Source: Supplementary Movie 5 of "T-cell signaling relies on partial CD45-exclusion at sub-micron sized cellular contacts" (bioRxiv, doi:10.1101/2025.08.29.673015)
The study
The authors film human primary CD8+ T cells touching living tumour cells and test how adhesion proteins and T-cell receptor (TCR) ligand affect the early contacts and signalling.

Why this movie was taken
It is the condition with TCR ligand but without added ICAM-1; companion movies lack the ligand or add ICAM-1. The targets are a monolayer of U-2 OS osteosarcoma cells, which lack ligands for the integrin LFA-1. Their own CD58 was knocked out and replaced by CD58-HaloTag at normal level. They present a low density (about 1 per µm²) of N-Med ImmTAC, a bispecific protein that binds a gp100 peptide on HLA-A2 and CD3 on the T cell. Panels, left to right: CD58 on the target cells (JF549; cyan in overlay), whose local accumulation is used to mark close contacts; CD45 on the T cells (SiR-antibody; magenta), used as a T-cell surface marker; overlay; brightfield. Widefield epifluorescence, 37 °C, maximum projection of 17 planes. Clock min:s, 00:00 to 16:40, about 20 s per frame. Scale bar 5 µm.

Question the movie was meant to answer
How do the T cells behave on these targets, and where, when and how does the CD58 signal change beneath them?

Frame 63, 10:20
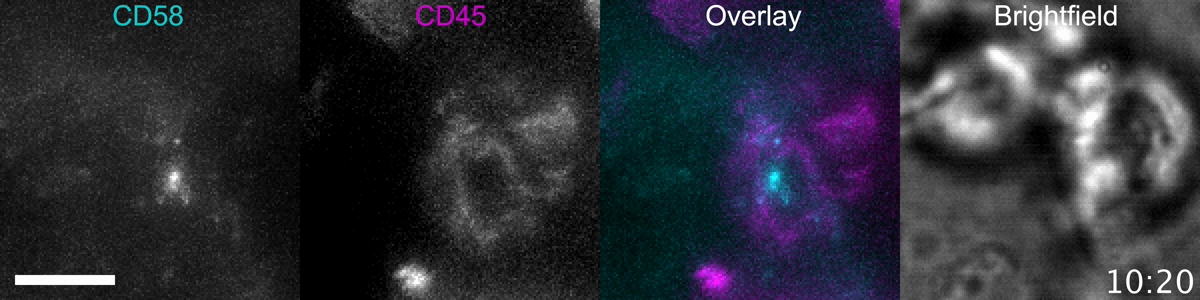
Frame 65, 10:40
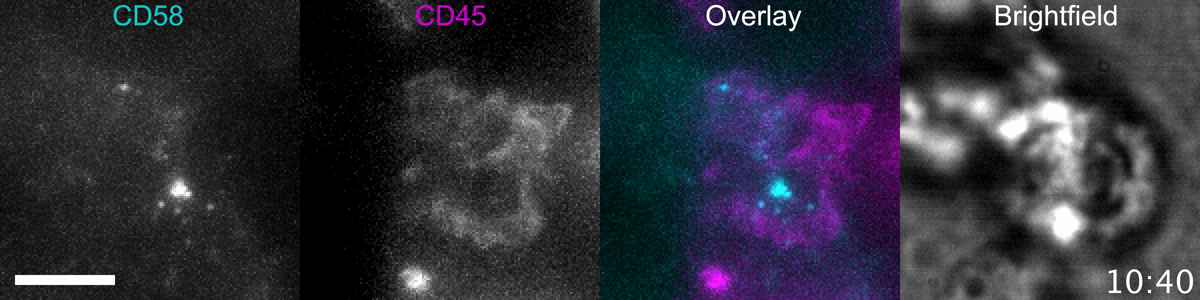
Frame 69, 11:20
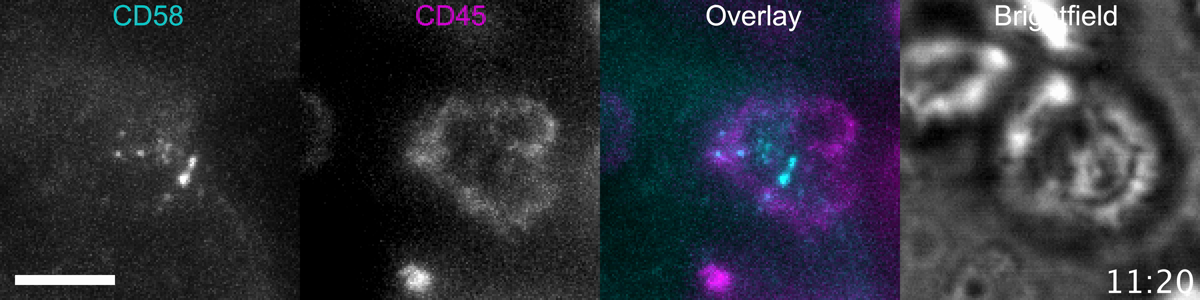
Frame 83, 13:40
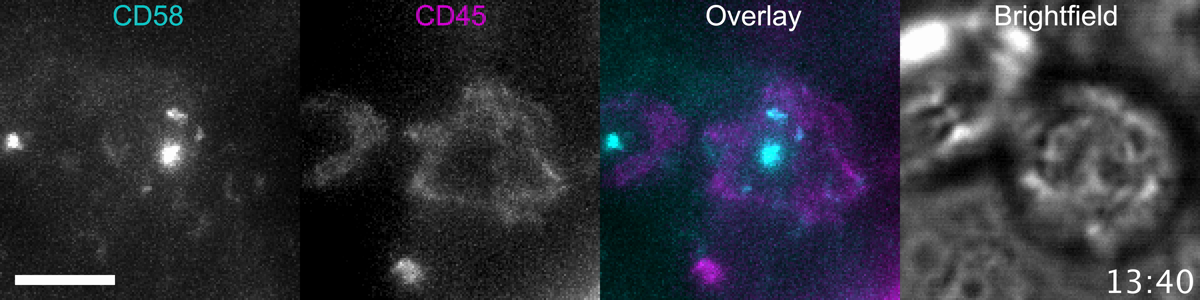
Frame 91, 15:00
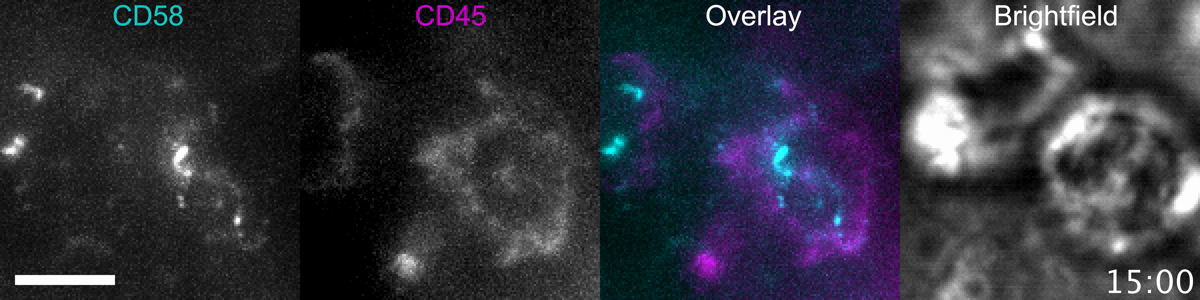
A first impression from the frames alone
One contact site outlives the individual contacts that form there. Seen: from 09:20 to 16:40 CD58 stays concentrated within roughly 1 µm of one site. Over that time the accumulation condenses, stretches into a chain, breaks into grains and re-forms, and the T-cell body shifts by micrometres around it. Early contacts lasted only about a minute. Known: CD2–CD58 bonds are short-lived and CD58 is mobile, so a site that survives its own fragmentation needs something beyond simple trapping. Inference: a target feature (membrane bump, local peptide–HLA/ImmTAC cluster, cytoskeletal corral) or a stable T-cell actin structure may re-nucleate contacts there. Slow drift of target or stage limits the positional precision.

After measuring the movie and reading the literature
One long-lived contact moves, but never fully breaks
In the one T cell followed, a bright adhesion patch lasts at least nine minutes and changes shape without ever vanishing, so nothing has to re-start it, and one cell filmed without the T-cell receptor ligand shows a similar patch.

Limits first: this is one T cell in one film. CD2, actin and target cortex are not imaged, and the decisive tests (photobleaching, labelled ImmTAC, a second T cell visiting the same spot) cannot be run on it. Any mechanism is inference.

The first reader saw CD58 held near one place from 09:20 to 16:40, surviving break-up, and inferred that something re-seeds contacts there. The concentration is real. In 21 of 23 time points the dominant patch lies within 1 µm of its mean, RMS 0.64 µm against 1.8-2.9 µm for unrelated positions. Stage drift is under 0.25 µm where the landmark is clear.

The stronger claim, that the site outlives its contacts, is not supported. The patch stretches and splits, but signal near the site stays at least half its maximum in all 23 time points. Masks link into one unbroken chain from 07:20 to the end at thresholds of 90 and below; shuffled or jittered frames link for 3.5-7 time points at thresholds 50-90. At 110 and above the chain breaks, so the brightest core is intermittent. The place also moves: one of two re-condensations is 1.9 µm away, the other 0.4 µm. An earlier patch lasted from 03:40 to 08:00, 2.2 µm away, and passed on its role through a visible chain.

Patch and cell part clearly only after 14:20: the cell moves roughly 2-2.7 µm, the patch 0.7-0.9 µm, by eye and by automatic edges. Earlier, centres read by eye give equal scatter in both frames, but the noisier automatic edge favours the target frame. Patch and cell steps are uncorrelated. These points speak for some hold or drag by the target and lower my confidence.

In 1 of 1 no-ligand cell (movie 1) a central patch also persists, disperses and re-condenses, so TCR ligand is not required there. The ICAM-1 cell also keeps puncta. Neither was tested for lag.

The simplest account is a durable CD2-CD58 contact population gathered inward and rearranged. The source paper shows this cell's central patch in Fig. 3a, the same condition by light sheet in Fig. S5g, and mentions centripetal motion, but plots no persistence. Persistent CD58-marked contacts without TCR are in print on bilayers (PMC10036606). I rate this a new case of a known kind; what remains new is a patch that splits and re-coalesces on a live target, and a lag in one cell.

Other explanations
1. Target feature (bump, corral) that re-nucleates contacts, about 15%. For: late scatter 0.31 µm in target frame against 0.82 µm (by eye) or 0.99-1.06 µm (automatic edge) in the cell frame; the brightest core is intermittent at thresholds 110-130. Against: signal never leaves; the patch wanders 2.5 µm; the preferred place changed by 2.2 µm around 08:00. A passive target drag is easier to fit than a fixed nucleator.
2. Local ImmTAC or peptide-HLA cluster as necessary cause, about 5%. Against: 1 of 1 no-ligand cell does the same. ImmTAC is unlabelled here; a contribution is not excluded.
3. The T cell simply stays put. Fits 09:40-14:20 with centres read by eye; the noisy automatic edge does not confirm it. Fails after 14:20. Part of the best account, not counted separately.
4. Drift, duplicate frames or display, below 5%. Ring stable to 0.25 µm; duplicates removed; CD58 clips at its brightest pixels, so brightness is a lower bound.
5. Uptake or trogocytosis making an internal CD58 blob, about 10%. A maximum projection cannot exclude it; chains and grains make it less likely.

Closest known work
Nearest: PMC10036606 (opened at passages): CD58-marked contacts on bilayers persist through the scanning stage, also without TCR, and track length correlates with peak CD58 (r = 0.75). Same: durable CD2-CD58 contacts without TCR signalling. Differs: model bilayer and small separate contacts. Left as new: a micrometre-sized patch on a live target that splits and re-coalesces, and its late lag, each described here from one or two cells.
Source preprint (opened): centripetal motion; the same cell in Fig. 3a.
PMC11969063 (opened): review, nothing on site re-use in the passages read.
PMC5775504 (abstract only): durable T-cell interactions without a stable synapse, at cell scale.
PMC12936205 and PMC6591008 (abstracts only): receptor microclusters moving or coalescing with actin; other molecules.

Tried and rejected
CD45-positive speck as drift marker (moves independently of the ring). Automatic CD45 footprint (contaminated by debris and neighbours), replaced by centres read by eye. Automatic left/top edge as an objective check: agrees on the late lag, too jumpy before 14:20, and there it does not confirm the by-eye equality. One run returned nothing and was redone. Single brightest pixel as position (jumps between grains). Independent-random null is too lenient alone, so chain connectivity with shuffled and jittered controls was added; it does find breaks (first minutes here, end of movie 1, thresholds 110-130).

